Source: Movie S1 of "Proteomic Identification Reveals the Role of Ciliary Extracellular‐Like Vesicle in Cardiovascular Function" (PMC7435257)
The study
The authors study the swelling, or bulb, seen on primary cilia of cultured cells, which they call the ciliary extracellular-like vesicle (cELV). They image single cells from the side, without fluorescence, and apply fluid shear.

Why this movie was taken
It is part of the basic description of the cELV, at a low shear chosen so as not to bend the cilium significantly. Left panel: live DIC side view of a cell with a cilium; "Cell" and "Formvar" (the film under the cell) are labelled, and the green arrow follows the cELV. Middle: computer mask of the cELV (green). Right: output of the tracking module (red). The two coloured panels are computed, not fluorescence. A black arrow in the left panel gives the flow direction while flow is on (0.3 dyn/cm2, 0:55 to 1:47). Clock in min:s, 00:00 to 02:22; taken at 0.8 frames per second. The cell line and scale are not given in the text available.

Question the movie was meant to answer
Where is the cELV on the cilium over time, and does its position or shape differ before, during and after low flow?

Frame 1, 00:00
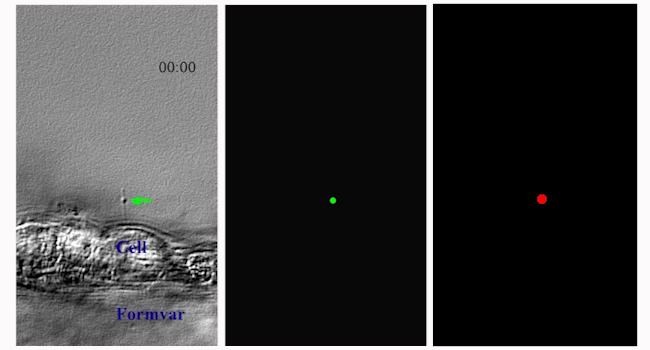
The cell holds a single primary cilium upright from its domed apical surface into still fluid, as flow has not yet begun. In other cells, such a cilium is a membrane-covered microtubule axoneme rooted in a basal body; it usually lacks the motile machinery, and motor-driven intraflagellar transport carries cargo along it. Primary cilia of kidney epithelium and endothelium have been linked to flow sensing through polycystin channels, although how directly the cilium itself signals is debated.

This cilium carries one compact bulb, the cELV, roughly two-thirds of the way from the cell surface to the visible tip. Thin shaft continues above it, so the bulb is not a tip swelling at this moment. It stands out in DIC because it is thicker or optically denser than the shaft, probably a pocket of ciliary membrane filled with fluid or cargo; a vesicle stuck to the outside would look similar. The shaft is nearly straight, with no obvious bend.

The experiment asks whether the bulb stays put, slides along the shaft or changes shape, first at rest, then under shear too gentle to bend the cilium much, then after flow stops. This frame gives the resting starting position; one frame cannot tell whether the bulb is anchored or mobile.

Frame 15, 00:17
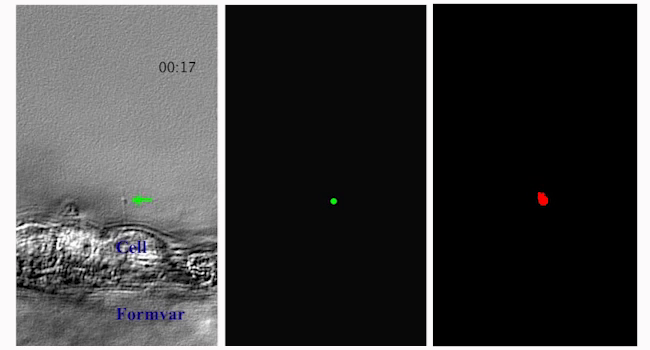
Still without flow, the cELV stays on the same stretch of the cilium, making only small excursions of about its own diameter or less, first toward the tip and then back again. With no net travel in 17 seconds, the resting bulb is not being carried steadily along the axoneme. In other systems, intraflagellar transport trains move at a few tenths of a micrometre per second or faster, so cargo riding one would probably have moved noticeably by now. The small wandering probably reflects thermal jostling of a slender shaft on a compliant base, or slight local slip of the bulb. The tracker's outline gains irregular lobes, but its computed mask stays round, so this does not show that the bulb is deforming.

The bulb is fainter in DIC by 00:17, most simply because the cilium has tilted slightly out of focus; loss of contents is possible but not shown. On the neighbouring cell, a rounded surface bump becomes clearer, perhaps a membrane bleb or also a focus change.

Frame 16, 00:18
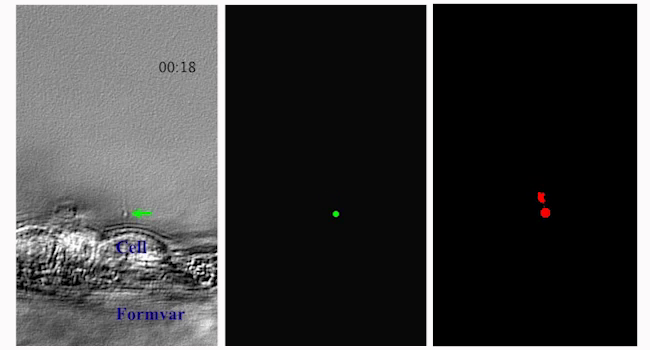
Before any flow, the cELV shifts toward the cell within about one second, dropping roughly two bulb diameters to the lower third of the cilium, just above the apical membrane. Thin shaft persists faintly above it and the cell body moves far less than the bulb, so the bulb most simply slid along the cilium rather than riding down on a collapsing one. Shear cannot be the cause.

A mobile membrane pocket could do this if fluid inside the ciliary sheath redistributes, or if dynein-driven retrograde transport pulls it baseward. The sudden step after a quiet period suggests release from a holding point, but that is a guess.

The focal plane changes in this same second: the bulb's DIC shading inverts and the apical edge blurs. Fading of the first bulb while a second came into focus lower down is therefore a serious alternative, and this step alone cannot exclude it.

The tracker now leaves a separate patch at the old site, so the lobes I noted earlier were probably a trail of past positions, and the wandering did not show that the bulb is fixed.

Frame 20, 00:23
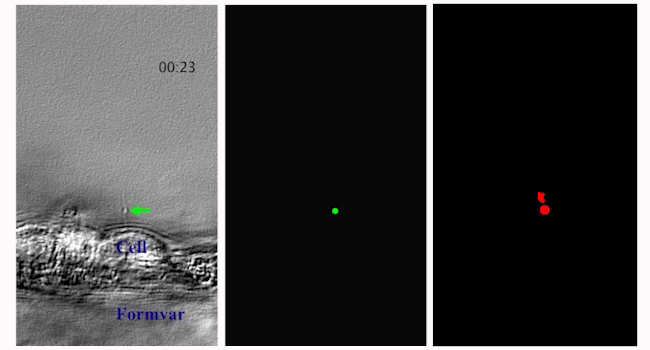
After its abrupt drop, the cELV settles on the lower part of the cilium and stays there for the next five seconds, still without flow. It creeps back toward the tip by only about half its own diameter, with slight back-and-forth wobble, and does not return to its starting site. The earlier step was therefore not a momentary jump or tracking error. The pattern so far is a pause, a fast step and another pause, which does not look like steady motor transport. It would fit a bulb that is loosely held and occasionally slips, although brief motor engagement is also possible.

Thin shaft is faintly visible above the bulb and, at times, down to the apical membrane, so the bulb remains part-way along an upright cilium. No second bulb appears at the old site, which modestly favours relocation over two separate swellings. The bulb looks rounder or slightly elongated from moment to moment, but it is too small and faint to show a real shape change.

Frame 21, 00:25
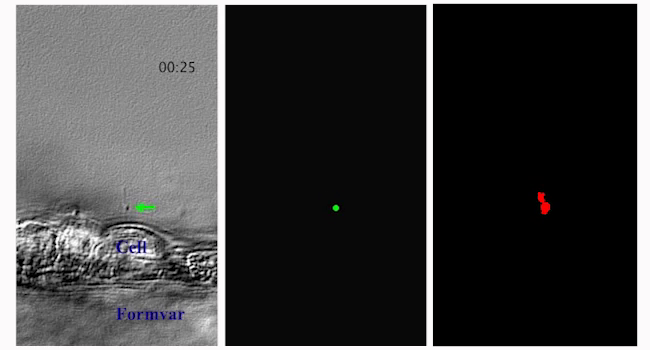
The cELV remains on the lower part of the cilium, still without flow. It appears about half its own diameter higher than two seconds earlier, but the apical outline appears higher by a similar amount as focus changes, so the bulb has probably not moved along the shaft at all. It seems to have been held again after its fast drop, rather than continuing to the base or returning to its original site.

The shaft above it is now clearer and nearly straight, confirming that the bulb sits part-way along an upright cilium. The bulb's darkest part lies slightly to one side of the shaft line, perhaps because the membrane bulges asymmetrically, although DIC shading could produce the same offset.

The bulb turns from bright to dark as the cell's apical outline sharpens, so this most simply reflects a focus change, not a change in contents. The neighbour's surface bump loses its rounded outline at the same time, favouring focus over the blebbing I suggested earlier.

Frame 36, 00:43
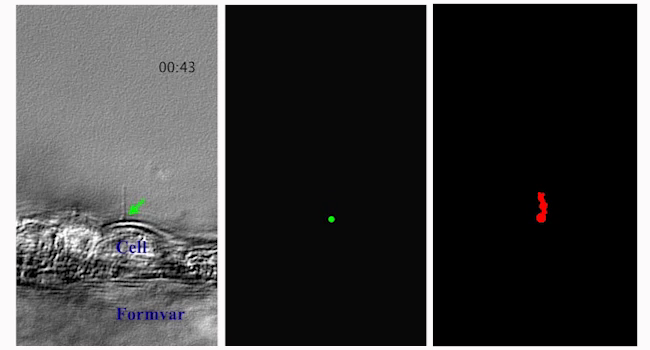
The cELV makes a second baseward step before any flow, after being held for about 22 seconds since its first drop. Until 00:40 it stays on the lower cilium with only small wobbles. By 00:41, within one interval between images, it has dropped about one and a half bulb diameters to the foot of the cilium, against the apical membrane, where it remains at 00:43. The shaft stays upright and straight with its tip at the same height, so the cilium has not shortened or bent to bring the bulb down. Focus does not change across this step, which makes it stronger evidence for a real jump than the drop at 00:18.

The hold I described at 00:25 was therefore a pause on the way to the base. Two steps in the same direction, separated by a long stop, hint at a baseward bias, perhaps from intermittent dynein-driven pulling or from membrane draining toward the cell; two steps could still be chance.

The bulb now shows as a compact body touching the bright cell edge, with the shaft bare where it had been held. It has therefore not been absorbed at once, although its outline cannot be separated from the apical membrane.

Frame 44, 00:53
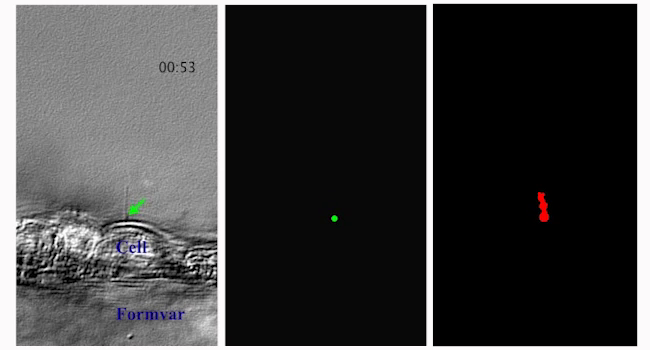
The cELV stays parked at the foot of the cilium through the last seconds before flow, so its second baseward drop has held for about twelve seconds. Along the shaft its core hardly moves, with no return toward either earlier site. The baseline for the shear test is therefore a bulb already at the base.

Around 00:48 the bulb shifts sideways by about a third of its diameter, away from the bumped neighbour, and broadly stays there. The shaft, still straight and upright, is also displaced the same way by 00:53, while the apical dome stays put. This shared shift modestly supports a bulb attached to the cilium rather than a feature of the cell edge. It probably reflects small swivelling or drift of the cilium's basal anchor.

The bulb comes and goes as a small dark body on the membrane, clearest around 00:45 and 00:51, and is reduced to a faint stub by 00:53. It has thus survived at least ten seconds against the cell, and prompt fusion is unlikely, but the contact with the bright apical edge prevents any judgement of its shape. The computed mask is a uniform disc and adds nothing on this.

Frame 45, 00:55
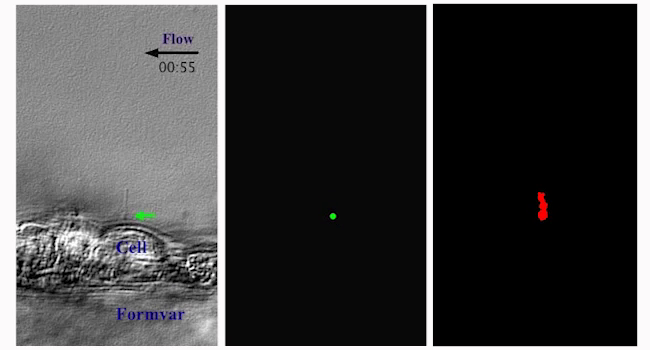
Gentle flow has only just begun, and the cilium does not bend with it: the shaft remains nearly straight and upright, with no downstream deflection of its tip. The drag at this shear therefore seems too small to overcome the stiffness of the axoneme and its basal anchor.

The cELV stays on the lowest part of the cilium, now faint. Focus changes as flow starts: the apical edge softens and appears lower, opening a narrow gap beneath the bulb, while the cilium's tip also appears slightly lower. The bulb's distance from the tip is about the same, so it has probably not slid along the shaft, although the computed mask places it about a third of a diameter tipward. This gives no flow response in the first second, and the change of focus would hide a small one. The bulb's shape still cannot be judged.

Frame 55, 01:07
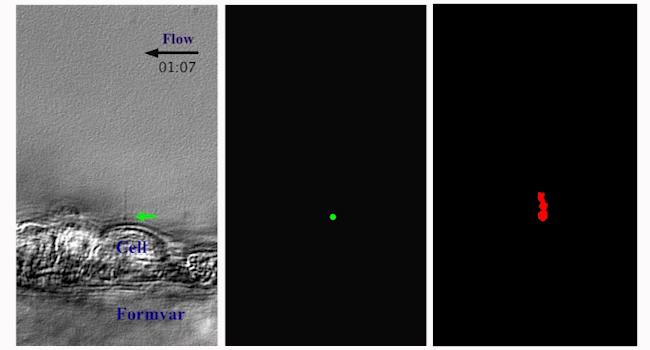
About twelve seconds into gentle flow, the cELV is still held at the foot of the cilium, with no sustained response to shear. Its faint dark core, whenever it can be seen, keeps nearly the same place on the lowest shaft; the computed mask wanders by about half a diameter, but the bulb itself gives no matching slip. The small sideways excursions of bulb and shaft run both upstream and downstream, whereas steady drag would be expected to bias them downstream.

The shaft remains upright and nearly straight at about the same height, so the axoneme and its anchor still resist this load. The bulb's low position may also shelter it, since fluid moves slowest next to the cell surface.

The neighbour's rounded bump returns as the shaft fades, again favouring a focus change. The computed disc is unchanged, but DIC cannot resolve the bulb well enough to exclude a shape change or a slower flow response.

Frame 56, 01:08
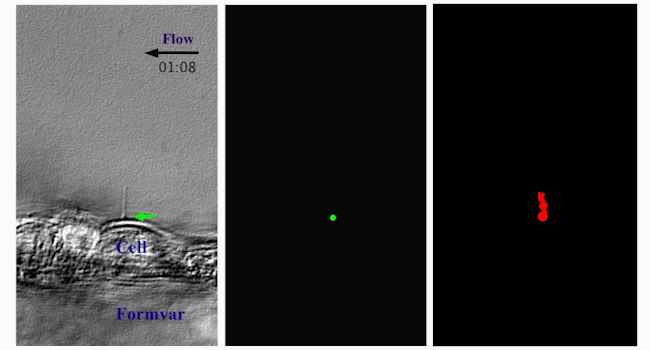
The cELV stays at the foot of the cilium under flow, moving by only a small fraction of its diameter in this second. With the cilium now in sharp focus, its shaft is a thin, nearly uniform rod up to a clear tip, with no swelling at either of the bulb's earlier sites. This strengthens the view that a single bulb moved baseward, over two swellings taking turns in focus, although a bulb that flattened and refilled lower down would look similar.

The axoneme is almost perfectly straight and shows no downstream lean, so this shear still does not visibly bend it or pivot its basal anchor. The shaft widens only slightly where it meets the apical membrane. The bulb is probably tucked there, but even in good focus it is not a distinct sphere, so partial flattening or merging with the cell membrane remains possible. The sudden sharpness, with the neighbour's bump fading again, reflects focus rather than ciliary growth or a flow response.

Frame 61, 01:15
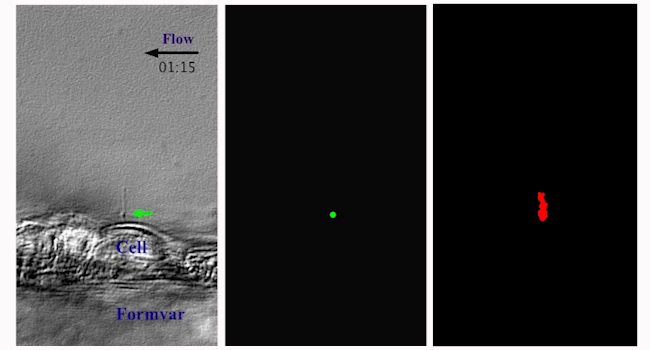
About twenty seconds into gentle flow, the cELV begins to lift off the foot of the cilium. It dips slightly at 01:10, then creeps tipward by a little over half its diameter by 01:15, gradually rather than in the abrupt steps seen before flow. It now stands as a small dark body on the lower shaft, with a narrow gap between it and the apical membrane. This weakens the possibility I raised at 01:08 that it was merging with the cell membrane: a discrete swelling has probably persisted.

Part of the gap arises because the apical outline also appears lower at 01:15, when focus or cell position shifts, so the true advance is small and not far beyond resting wobble. Flow could be redistributing membrane or fluid within the ciliary sheath, but the delay after onset leaves spontaneous movement equally plausible. The shaft remains straight and upright, so bending of the axoneme is not what displaces the bulb.

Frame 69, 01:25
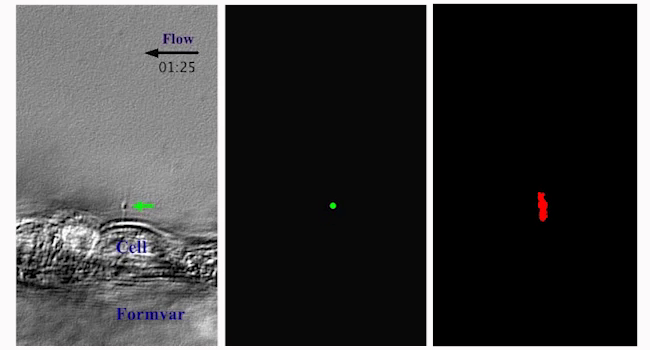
The cELV climbs clear of the foot of the cilium under flow, so the lift that began at 01:15 was real movement. It advances about one and a half bulb diameters tipward, mostly between 01:16 and 01:20, then nearly stops, reaching roughly mid-shaft. This climb is spread over several seconds, unlike the abrupt drops. The cilium's tip holds nearly the same height, so the bulb has slid along the cilium.

Thin shaft is now visible below as well as above the bulb. A discrete swelling therefore survived its stay at the base, and lasting fusion with the cell membrane, which I had left open, is unlikely.

The bulb is back near the stretch it occupied before its second drop, so its mobility is reversible. This weakens a fixed baseward bias. Brief kinesin-driven pulling or fluid redistribution within the sheath could drive the climb. Flow may favour it, but the delay since onset and similar moves at rest make chance plausible.

From about 01:20 the still-straight shaft leans five to seven degrees upstream, against the flow. Drag cannot push it that way, so basal-anchor motion is probably stronger than drag at this shear, and downstream bending does not explain the climb. The bulb looks compact and round, but focus changes preclude judging its size.

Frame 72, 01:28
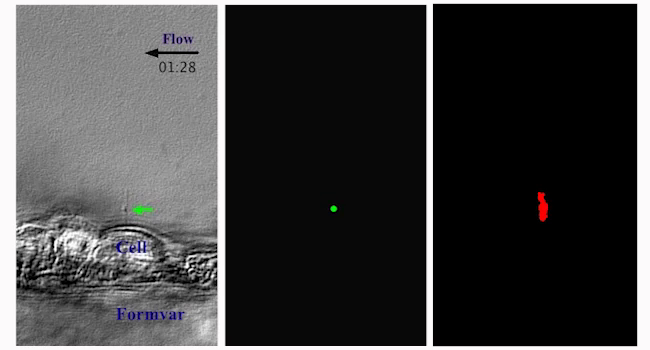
The cELV pauses again after its climb, holding the same stretch of the cilium, slightly below mid-shaft, while flow continues. It drops by about half its diameter by 01:28, but the apical membrane and cilium tip also appear lower, so the bulb has hardly moved along the shaft. This fits the earlier pattern of moves separated by holds, as if something local, perhaps membrane tension or a loose axonemal attachment, retains it between moves.

At 01:27 the cilium comes into sharp focus and shows one distinct swelling with thin shaft on both sides. At 01:08, in similarly good focus, this stretch was bare, so the climb was a real relocation rather than an effect of focus. The bulb is compact and may bulge more to one side, though DIC shading could mimic that. It fades by 01:28 together with the shaft, which points to focus rather than loss of contents. The shaft remains straight and still leans a few degrees upstream, so flow is not bending it.

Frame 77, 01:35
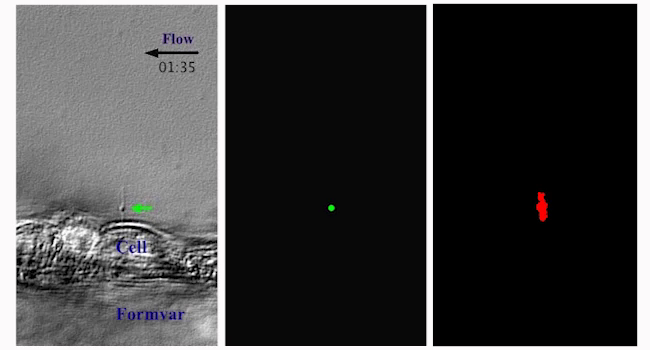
The cELV stays held just below mid-shaft for another seven seconds of flow, so the pause after its climb continues. It wobbles by less than half its diameter, first slightly tipward and then back. By 01:35 the apical membrane and cilium tip appear a little higher while the bulb does not follow. It has therefore slipped at most about half a diameter closer to the base, too little to call a new baseward move.

The cilium swings back from its upstream lean to upright: the upper shaft moves downstream by about half a bulb diameter, the foot and bulb by less, while the cell body hardly moves. The shaft stays straight, so this looks like rotation with a little sideways movement at the basal anchor. It goes with the flow, but it only returns the cilium to upright and flow has been steady for over half a minute, so drag need not be the cause.

The bulb now shows as a compact bead with shaft above and below it, supporting my view that its fading at 01:28 was a focus effect and not loss of contents. It looks briefly elongated at 01:33, then round, but at this size focus and DIC shading could explain that, so flow has produced no convincing shape change.

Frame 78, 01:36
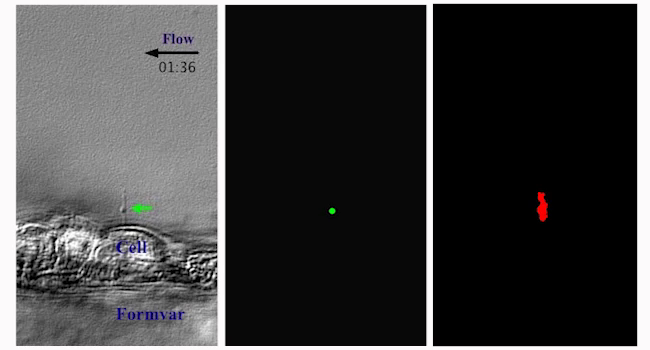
The cELV keeps its hold on the shaft, just below mid-cilium, through another second of flow. The bulb drops by about half its diameter, but the cilium's tip drops by a similar amount and the apical membrane appears at least as much lower. The whole cilium and cell surface have therefore shifted or changed focus, and the bulb has not stepped baseward. The gap between bulb and cell widens again, so the slight slip toward the base that I allowed at 01:35 was probably mostly apparent.

Thin shaft shows above and below the bulb and stays upright, so the axoneme still resists this shear. The bulb lies slightly to the downstream side of the shaft, as it did a second earlier. Its membrane may bulge asymmetrically, but it showed a similar offset before flow and DIC shading could produce one, so this is not evidence that drag is deforming it.

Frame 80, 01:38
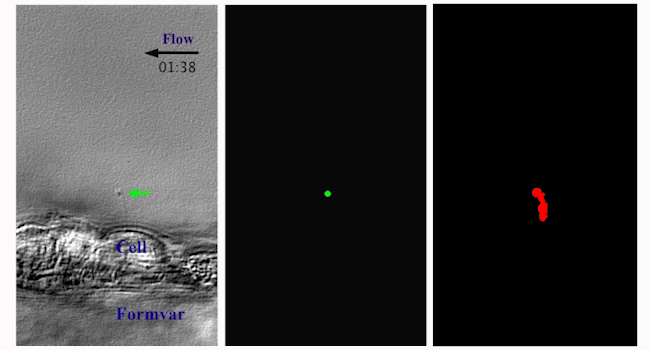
The cELV leaves its hold and jumps tipward between 01:37 and 01:38, by about two and a half bulb diameters, to just below the height where the cilium's tip last stood. The apical membrane barely moves, so a shift of the whole cell does not explain this. It is the largest tipward move so far, and its suddenness suggests release from a local restraint, followed by membrane or fluid redistribution within the sheath or rapid motor pulling. It happens about 40 seconds into flow, and similarly abrupt drops occurred at rest, so flow need not be the trigger.

The bulb also moves downstream by somewhat over half its diameter. The shaft is now almost invisible, so the upper cilium may have leaned, or focus may have changed. Shedding is possible, but a free vesicle at this height should be swept away within about a second at this shear, so attachment seems likelier. A second swelling appearing near the tip is not excluded.

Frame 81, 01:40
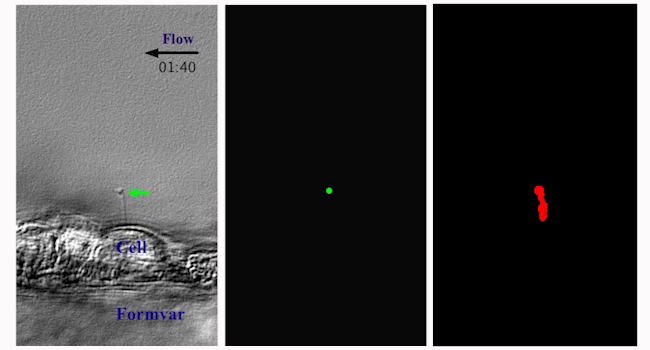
The cELV is now at or very near the tip of the cilium and is still attached, so the abrupt tipward jump carried it to the distal end without shedding it. With the shaft back in focus, it runs unbroken from the apical membrane to the bulb, with no shaft visible beyond. Its mid-portion, where the bulb had been held, is bare. This makes a second swelling less likely and favours one bulb sliding tipward, although emptying there and refilling at the tip would look similar. The bulb and apical membrane rise together by a similar small amount, so the bulb is being held again.

The shaft is straight but tilts a few degrees downstream, and the bulb overhangs that side. A bulb at the tip meets faster fluid and has more leverage, so drag may be pivoting the basal anchor slightly. However, the cilium leaned about five degrees the same way in still fluid during the first 17 seconds, so the tilt does not need drag. The bulb looks broader and lopsided, perhaps because membrane is pooling at the tip, but DIC shading and focus prevent a firm call.

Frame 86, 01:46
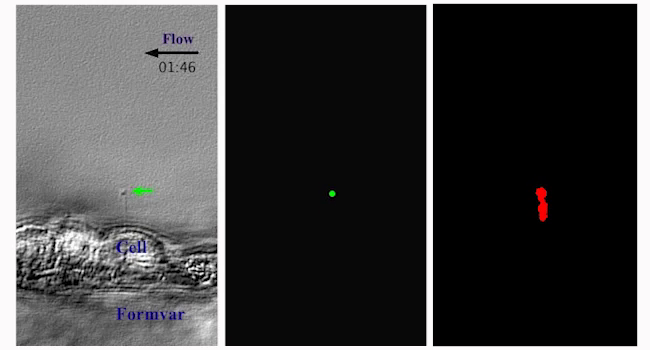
The cELV stays docked at or very near the tip of the cilium through the last six seconds of flow, so its tipward jump has become another stable hold. Its distance from the apical membrane barely changes, and its up-and-down wobble stays within about half its diameter. Bare shaft continues to link it to the cell, which makes shedding unlikely at this shear.

The slight downstream tilt I noted at 01:40 mostly relaxes within the next second or two, as the bulb swings back upstream by about half its diameter with flow still on. A constant drag on the bulb should have kept the cilium leaning, so the tilt was more probably passing swivel of the basal anchor or cell drift.

The bulb's broad, lopsided look gives way to a compact body with a dark core, changing together with the focus of the cell edge, so membrane pooling at the tip is not supported. The post-flow comparison will therefore start with the bulb at the tip, whereas flow began with it at the base.

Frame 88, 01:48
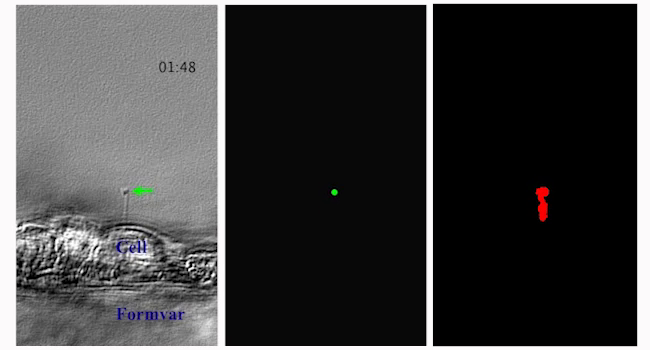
Flow has just stopped, and the cELV stays docked at or very near the tip of the cilium, with no immediate slide back toward the base. Its distance from the apical membrane changes by only about a quarter of its diameter, so steady shear is not needed to hold it there, at least for this first second.

The bulb swings upstream by about a third of its diameter, and the shaft changes from a very slight downstream lean to a slight upstream one. Loss of drag could let the basal anchor spring back, so a small flow-induced tilt remains possible. However, part of the swing came before flow stopped, and similar swivelling occurred at rest and under flow.

The shaft, now in sharper focus, runs unbroken from cell to bulb, confirming that the bulb is still attached. The bulb again looks broader and lopsided, but this accompanies the focus change and does not show a shape response to flow stopping.

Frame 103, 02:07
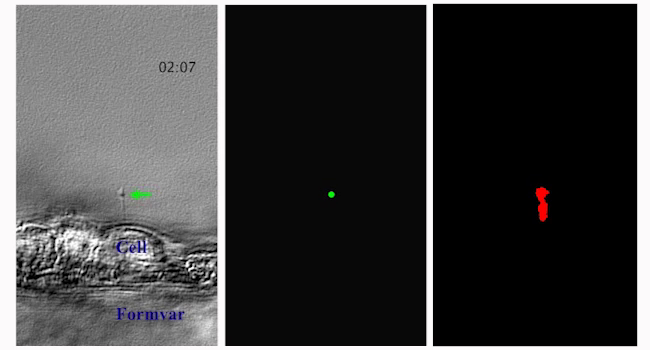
The cELV stays docked at or very near the cilium's tip for about 20 seconds after flow stops, so continued shear is not needed to keep it there. Its distance from the apical membrane varies by little more than half its diameter. The long hold does not show whether flow helped put the bulb there, because bulb moves and holds also occurred at rest.

The bulb drifts a little further upstream until about 02:00, then between 02:00 and 02:05 swings by rather more than its own diameter in the former downstream direction. The still-straight shaft goes with it, moving less and ending slightly tilted that way, while the cell dome does not move. The cilium probably swivels and shifts at its basal anchor; in other cells, actomyosin-driven basal body motion has been proposed to contribute to ciliary tip fluctuations (PMC7105448). No flow is present to push it this way, and elastic recoil should go upstream, so neither explains the swing. The upstream swing at 01:48 could equally have been wandering, which weakens the spring-back I suggested.

The bulb is mostly a compact bead, slightly oblique at 02:05, then faint and more pointed at 02:07. The shaft fades with it, so focus is likelier than real deformation, although a short stub of cilium beyond the bulb is possible.

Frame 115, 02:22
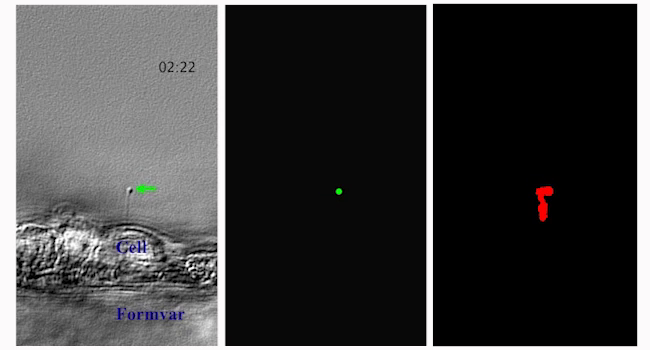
The cELV remains docked at or very near the cilium's tip until the movie ends, 35 seconds after flow stops. Its distance from the apical membrane changes by about half its diameter at most, with no baseward step. This hold of roughly 44 seconds is the longest seen, perhaps because the distal end retains the bulb, but it is a single instance.

The cilium itself swivels again. After staying mostly toward the former downstream side until about 02:17, the bulb swings roughly its own diameter upstream by 02:22, back to the furthest upstream position it reached at about 02:00. The shaft stays straight, tilts about five degrees the same way and its foot shifts slightly with it, while the cell dome does not move. Because such swings run both ways without flow, leaning is not a reliable sign of drag; movement of the basal anchor is probable.

The bulb ends as a compact bead with no shaft visible beyond it, so the pointed shape at 02:07 was probably focus. In this one cell the bulb visited base, mid-shaft and tip, with abrupt moves both at rest and under flow, so neither a shear-driven relocation nor a shape change is established.

